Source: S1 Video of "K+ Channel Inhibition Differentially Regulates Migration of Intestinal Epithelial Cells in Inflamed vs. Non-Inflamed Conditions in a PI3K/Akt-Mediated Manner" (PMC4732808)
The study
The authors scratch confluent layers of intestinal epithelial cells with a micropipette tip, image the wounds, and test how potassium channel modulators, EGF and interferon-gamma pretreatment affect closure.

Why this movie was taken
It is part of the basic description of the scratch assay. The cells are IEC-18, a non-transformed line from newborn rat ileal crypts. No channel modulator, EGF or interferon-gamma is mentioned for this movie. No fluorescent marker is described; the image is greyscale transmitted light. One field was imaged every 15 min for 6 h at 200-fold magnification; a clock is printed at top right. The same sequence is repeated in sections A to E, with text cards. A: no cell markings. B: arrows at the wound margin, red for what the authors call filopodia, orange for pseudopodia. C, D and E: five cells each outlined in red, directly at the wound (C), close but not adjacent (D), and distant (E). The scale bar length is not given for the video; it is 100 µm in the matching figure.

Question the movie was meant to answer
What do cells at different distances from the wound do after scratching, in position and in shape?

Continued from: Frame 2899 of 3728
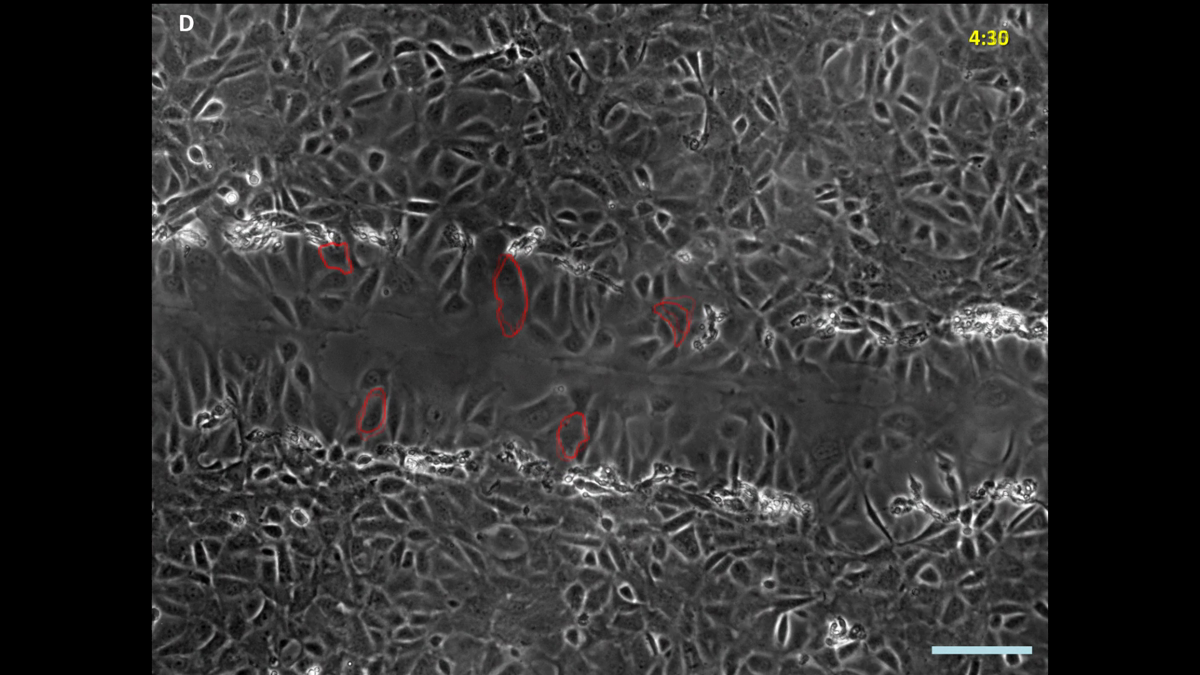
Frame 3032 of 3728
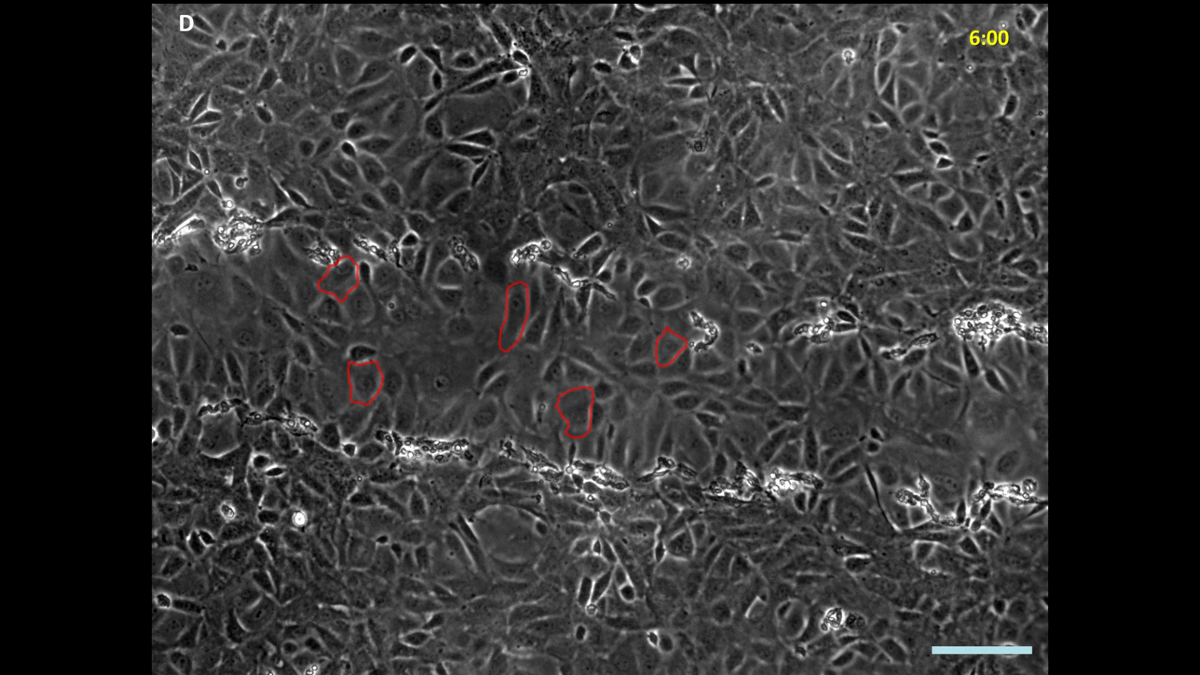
Second-line cells keep moving after cover has largely formed, and several now bring up their rears. All five outlined cells shift a further 20 to 30 µm or so toward the gap between 4:30 and 6:00 if the bar is 100 µm, about 0.2 to 0.3 µm per minute, similar to the later redistribution of nuclei seen in section B.

The middle upper cell advances its rear about 25 µm, mainly between 4:45 and 5:30, losing its pointed tail early. Its narrow front extends until 5:30, then draws back about 10 µm, leaving the cell shorter. Myosin-driven rear release followed by contact-suppressed protrusion would explain this, as in the margin cells.

The left upper cell enlarges again, so its earlier compaction was temporary; the lower right cell also widens, probably as neighbours ahead free space. The lower left cell keeps the same nucleated neighbour directly ahead, which supports coherent sheet movement there, although five outlines cannot separate pulling from crawling.

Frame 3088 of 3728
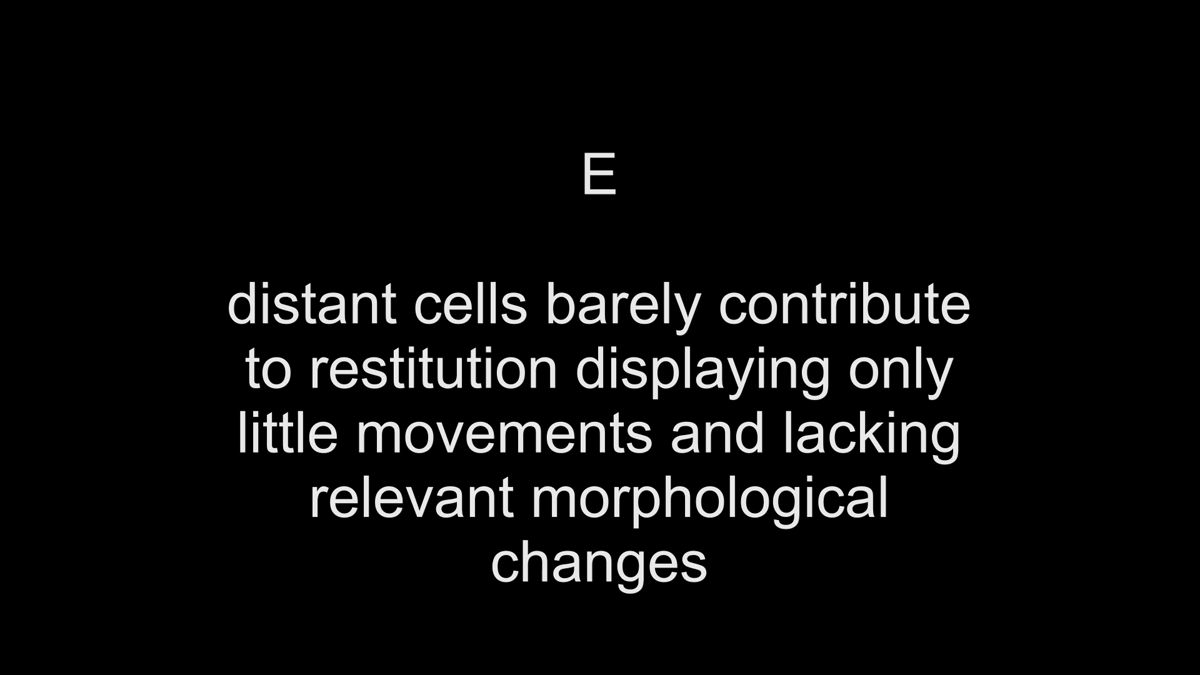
The sheet is only held at 6:00 before a title card replaces it, so its behaviour stands as last described. The card introduces section E with the authors' claim that distant cells barely move and lack relevant shape change. Earlier sections partly support this: distant cells stayed packed without a common alignment. But they did shift, and after about 3:00 both sheets crept toward the wound, by roughly 5 to 8 µm in all at 100 to 150 µm behind the margin, so "little movement" should not be read as none.

If distant cells supply little net movement, cells near the wound must cover most of the gap by each occupying more area, which fits the flatter, more widely spaced cells already seen there. Pull passed through junctions probably fades with distance as each row grips the substrate. In other epithelia, however, stress and ERK activity can spread many rows back over hours; in MDCK sheets, ERK activation travels in waves from leader to follower cells (PMC8548211). The useful test is therefore net drift toward the wound against undirected jostling, and a later onset would suggest a signal still spreading at 6 h.

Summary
IEC-18 cells close a scratch by restitution: they spread, crawl and draw their neighbours forward. At 0:00 many margin cells were narrow, crowded and phase-bright, probably compressed by the tip or by recoil. Ragged fringes appeared by 0:15 and lamellae were broad by 1:00, while most cell bodies stayed behind. Nuclei entered the gap from about 1:30. From 1:00 to 3:45 the faster edges advanced about 0.3 to 0.4 µm per minute (all distances assume a 100 µm bar). Second-line cells turned or stretched toward the gap and followed, some only after about 2:15. Fronts met in places from about 4:00 to 4:30, and little open substrate remained by 6:00. After contact, cells kept bringing up nuclei and rears, and several compacted. Rac-driven protrusion, myosin-driven rear release and cadherin coupling would explain this order, but none was measured. The uneven front argues against a purse-string as the main drive, and few cells looked possibly mitotic.

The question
The movie answers this for 15 outlined cells, with net movement falling steeply with distance. Margin cells advanced 65 to 90 µm by 4:15 and 75 to 125 µm by 6:00, and changed most: they flattened, fanned out or stretched, then some compacted (section C, frames 1828 to 2360). Second-line cells advanced 35 to 55 µm by 4:30 and 55 to 80 µm by 6:00, often turning across the cut (section D, frames 2507 to 3032); one of them shares its 0:00 outline with a margin cell, so its starting rank is uncertain. Distant cells, about 135 to 260 µm behind the margin, moved little but not randomly (section E, frames 3179 to 3725): two ended about 20 µm nearer the wound, one about 13 µm nearer, and two within about 6 µm of their starting depth. Most of that came after 3:00, as did a slow drift of both whole sheets, about 0.05 µm per minute 100 to 150 µm back. Their outlined areas changed far less than those of margin cells, yet one cell elongated across the cut and another turned toward it. "Barely contribute" therefore holds for the gap already closed, but the late drift suggests that pull or signal was still spreading backward at 6:00. Five chosen cells per zone illustrate behaviours, not their frequency.

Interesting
Some margin cells hold their tails for hours, then retract them quickly: the left lower cell's tail shortened by at least 20 µm between 5:30 and 5:45. Rear adhesion may limit cell-body advance. The retraction is fairly certain, the cause a guess; test with paxillin and myosin reporters, or mild blebbistatin, at one-minute intervals.

Lamellae cover the middle before nuclei fill it, and cell bodies still move at 6:00. Optical closure may therefore precede barrier recovery. I am confident of the order but not of the barrier; test with ZO-1 and E-cadherin staining and local tracer leak at timed stages.

Bright clumps stay mostly near the original margin while cells pass between them. They are probably damaged cells, and could obstruct neighbours or release ATP and growth factors. Their persistence is clear, their role unknown; test with propidium iodide, by washing them away, or by comparing scratches with barrier-removal gaps, which leave little damage.

